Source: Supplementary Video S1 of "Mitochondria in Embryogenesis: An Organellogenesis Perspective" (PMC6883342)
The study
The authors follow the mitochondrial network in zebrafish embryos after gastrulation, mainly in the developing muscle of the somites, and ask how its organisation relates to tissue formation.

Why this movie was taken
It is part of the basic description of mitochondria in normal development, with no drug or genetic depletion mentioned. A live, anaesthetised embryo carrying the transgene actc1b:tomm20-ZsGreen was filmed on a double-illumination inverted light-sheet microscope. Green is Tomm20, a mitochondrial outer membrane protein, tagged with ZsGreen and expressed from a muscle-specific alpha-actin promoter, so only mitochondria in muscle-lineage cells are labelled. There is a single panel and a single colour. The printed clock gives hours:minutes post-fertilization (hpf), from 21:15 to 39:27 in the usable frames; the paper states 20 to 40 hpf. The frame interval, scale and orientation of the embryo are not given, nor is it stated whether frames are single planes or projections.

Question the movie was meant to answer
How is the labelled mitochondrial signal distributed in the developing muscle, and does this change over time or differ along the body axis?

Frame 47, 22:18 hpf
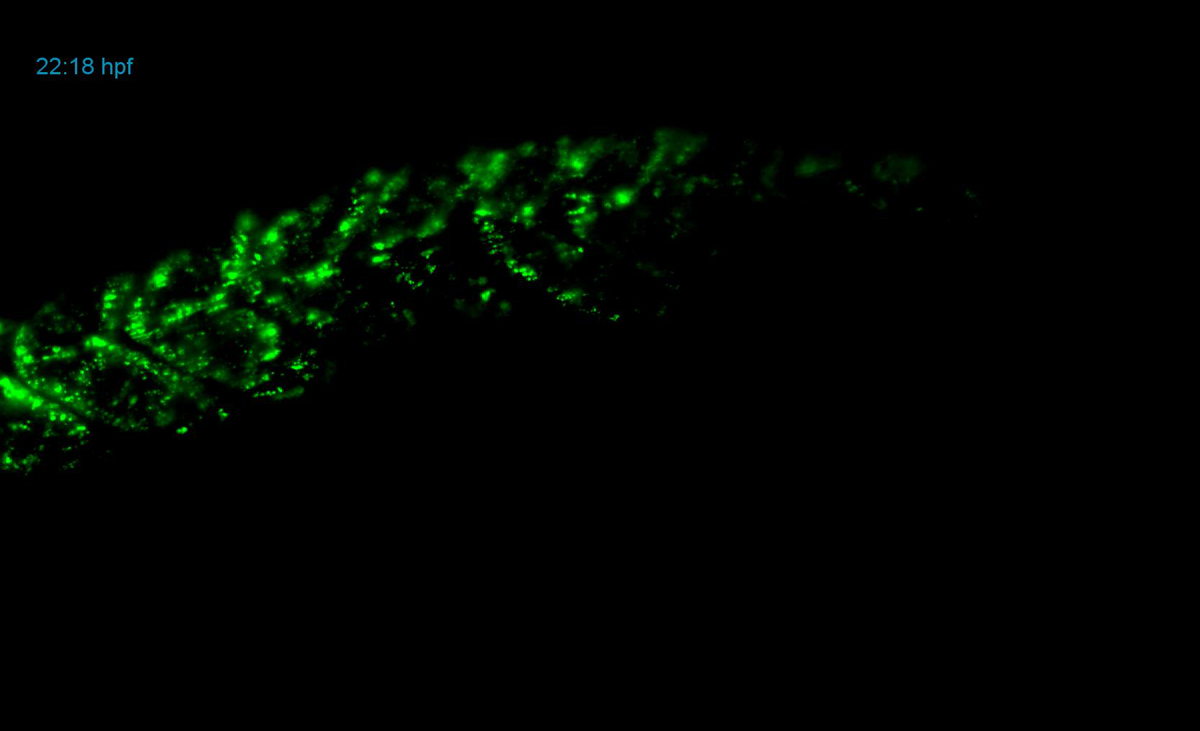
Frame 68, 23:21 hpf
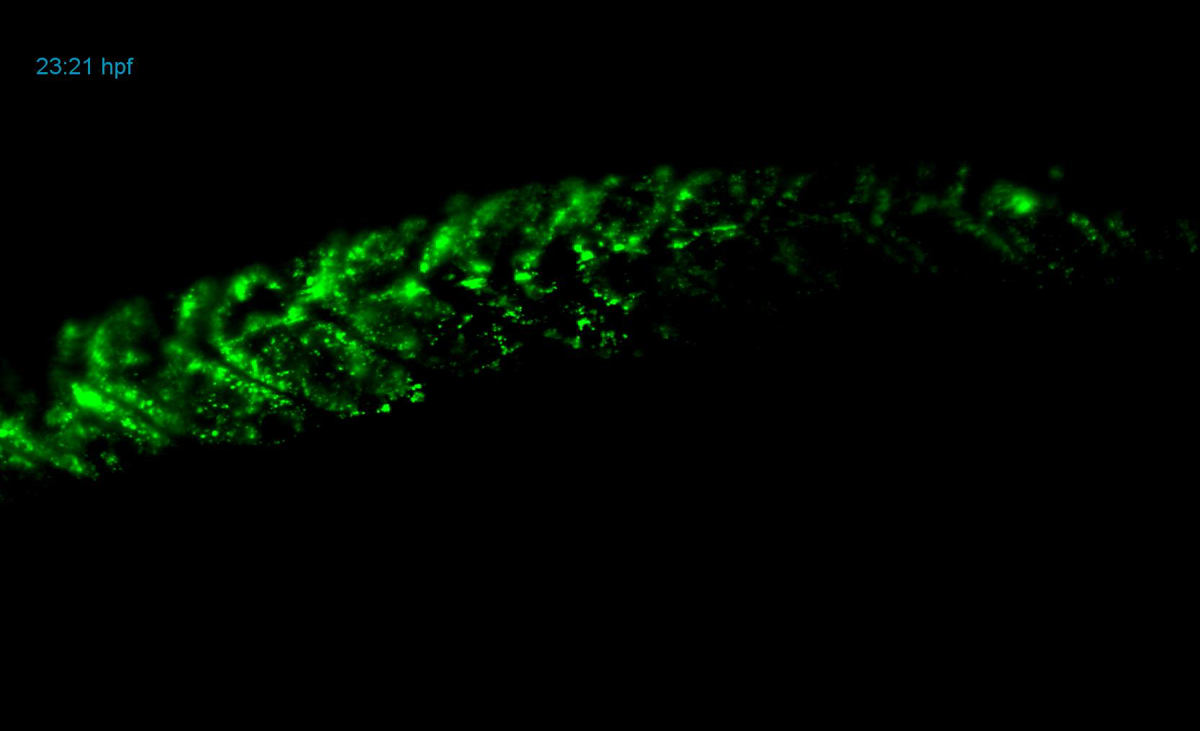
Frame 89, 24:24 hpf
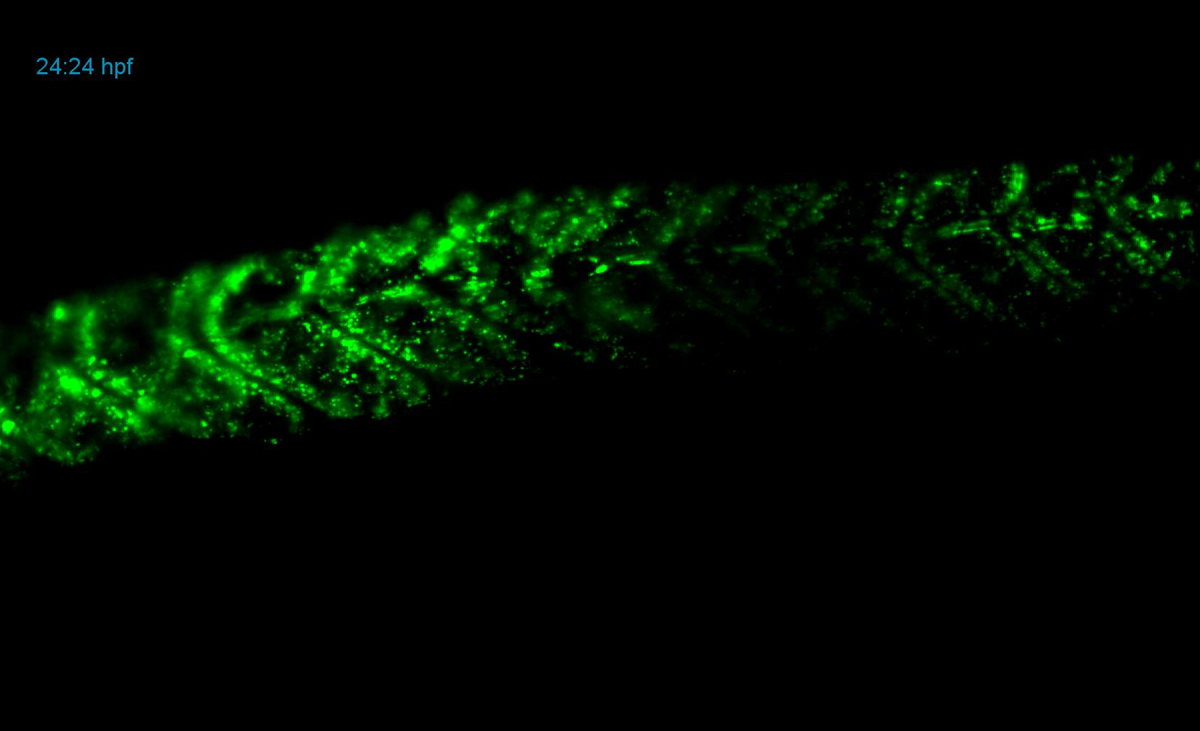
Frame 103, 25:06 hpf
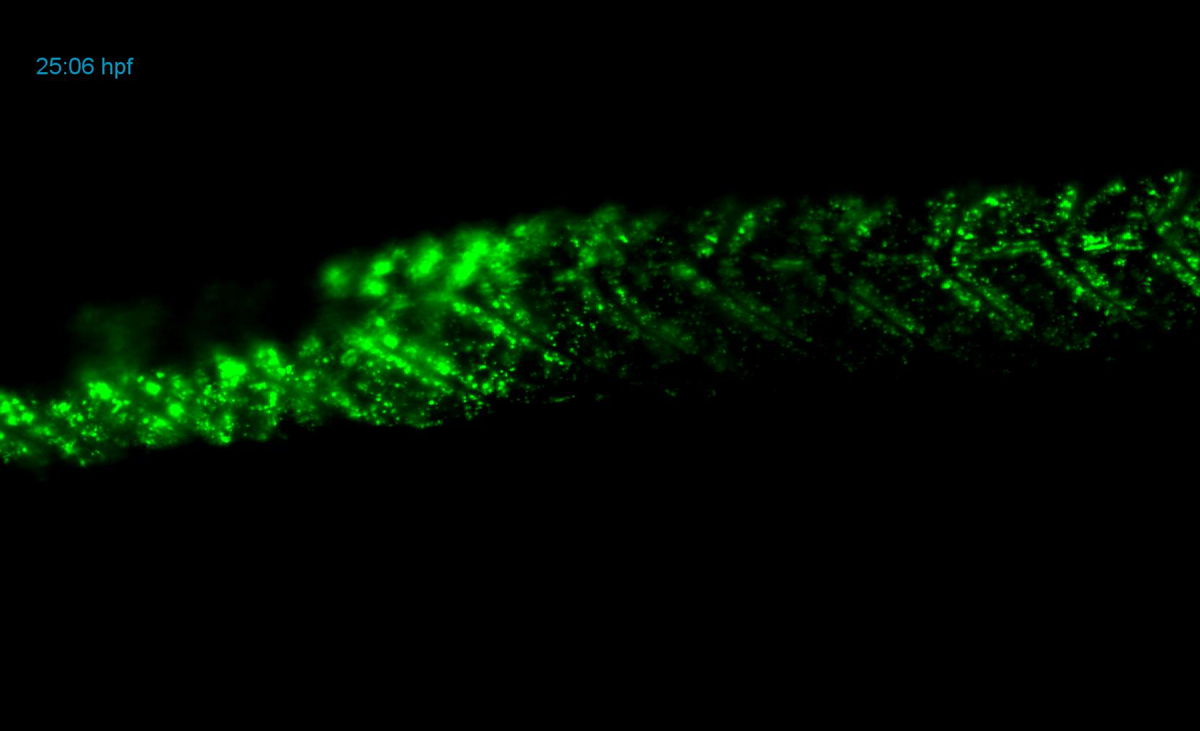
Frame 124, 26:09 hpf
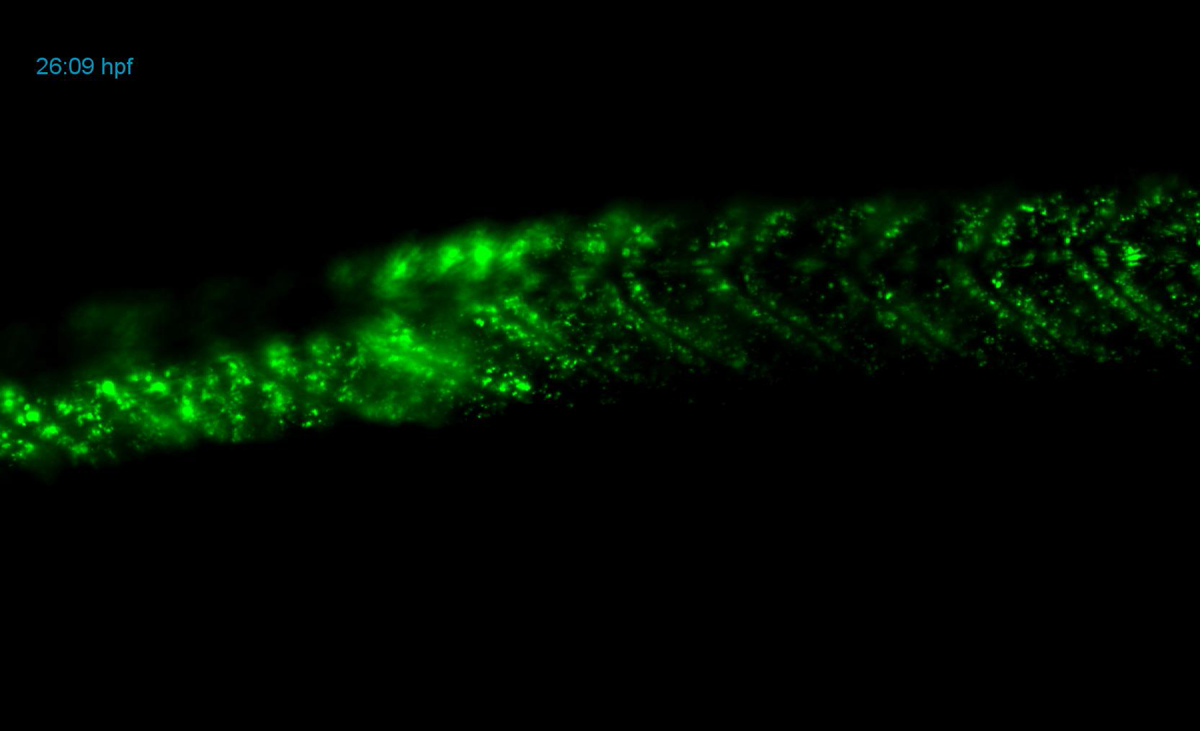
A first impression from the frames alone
Mitochondria line the probable fibre ends before axial rows are clear inside the myotome. Frames show paired rows of Tomm20-ZsGreen puncta flanking oblique gaps, clear in the trunk by 23:21 and through intermediate and tail segments by 25:06. The same rows return whenever a segment regains focus. At this stage the segment interior holds scattered puncta and haze, and obvious axial rows come hours later. Early crowding at fibre ends could support attachment to the myoseptum or sarcomere assembly there, or elongating cells may carry mitochondria at their leading ends. These functions are guesses. A plane cutting fibre tips at the boundary, or changing depth, could also create the apparent order.

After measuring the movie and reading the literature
Mitochondria gather at young muscle segment boundaries first
In zebrafish embryos about one day old, mitochondria in young muscle crowd along the borders between muscle blocks and later fill the space between, which is real in most borders measured here and is already a central result of the paper the movie comes from.

The finding says mitochondria line both sides of the oblique septa between young myotomes before they form rows along the fibres. It could not be tested at the level of single fibres, because the movie has one colour, one embryo and a changing depth.

The enrichment at boundaries is real. Against shuffled versions of the same pixels, 7 of 10 hand-marked septa at 23:21-25:06 have brighter flanks than the segment interior, on both sides, including 4 of 4 at 25:06 (3.5 to 7.1 times). At 26:48 it is 4 of 4. Three septa failed, with ratios of 1.2, 1.1 and 1.75; two of these were at 24:24. The dark gap that makes two rows out of one band is clear by eye and beats chance in 3 of 3 septa at 23:21, but in 0 of 7 at 24:24 and 25:06, where the interior is so sparse that minima are found anywhere. By 31:42 most ratios have fallen to about 1.3, a weak trace, as the interior fills.

An optical section grazing fibre tips is an unlikely sole cause. A rendered volume shows the same bands beside actin-labelled septa, though in an FCCP-treated embryo at 28 hpf; its control is mostly dispersed. I judged these two movies by eye only.

The order 'lining first, axial rows later' applies to fast fibres. Axial rows already exist at the midline in these frames and in surface slow fibres at 20 and 24 hpf.

All this is in the source paper. Its text states that fast-fibre mitochondria redistribute to somite boundaries from 20 hpf, are fully there at 24 hpf and spread again at 28 hpf, head to tail, citing this video. Figure 2 shows it by confocal and EM, quantifies it in 6 fish and draws the paired rows. Supplements add an endogenous protein and whole-tail views. Figures 4, 6, 8 and S8 show boundary rows kept when fission, myoblast fusion or mitochondrial function is blocked; Figure 7 shows them disrupted by cyclopamine.

Function is untested here. The first reader's guesses of attachment or local sarcomere assembly have no direct support, and sarcomeres already exist at 24 hpf. How mitochondria reach the ends, by exclusion from the centre or carriage with elongating tips, is inference; published boundary capture fits either. The finding is sound, but nothing in it is new.

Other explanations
1. Optical plane grazing fibre tips or focus change as sole cause: about 3%. For: focus and depth change in this movie. Against: bands in a 3D volume, in fixed planes and EM. 2. ZsGreen clumping: about 2%. For: punctate bright label. Against: endogenous MTCO1 at boundaries at 24 hpf, though fainter, and EM. Mechanisms within the best explanation, none tested here: 3. exclusion from the fibre centre by nuclei and new myofibrils, perhaps 40%; sarcomeres are present at 24 hpf and unfused fibres keep mitochondria at their ends. 4. Carriage by elongating tips and boundary capture, perhaps 30%; published elongation sequence fits, but the passages returned say nothing on mitochondria. 5. Active support of attachment or sarcomere assembly, perhaps 15%; no direct evidence.

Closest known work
PMC6883342 (opened; source): same reporter, stage, boundary lining, later spreading and head-to-tail order; nothing is left as new. PMC2543113 (opened at passages): same fast fibres elongate to and are captured at the boundary; the passages returned do not address mitochondria. PMC4506073 (not opened; abstract opening only): mitochondrial flashes and morphogenesis at 2-14 dpf, later.

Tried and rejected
Displaced-line controls: biased low, replaced by shuffles. Gap depth as proof of pairing: fails at 24:24 and 25:06 (0 of 7). Texture orientation for axial rows: weak, since dorsal coherence at frame 103 is already 0.21 and ventral regions include septal rows. Duplicates and saturation: do not explain the pattern. Measuring green against the red septum in Videos 2 and 3: only viewed, not quantified. Four literature searches gave no earlier description among the results shown.

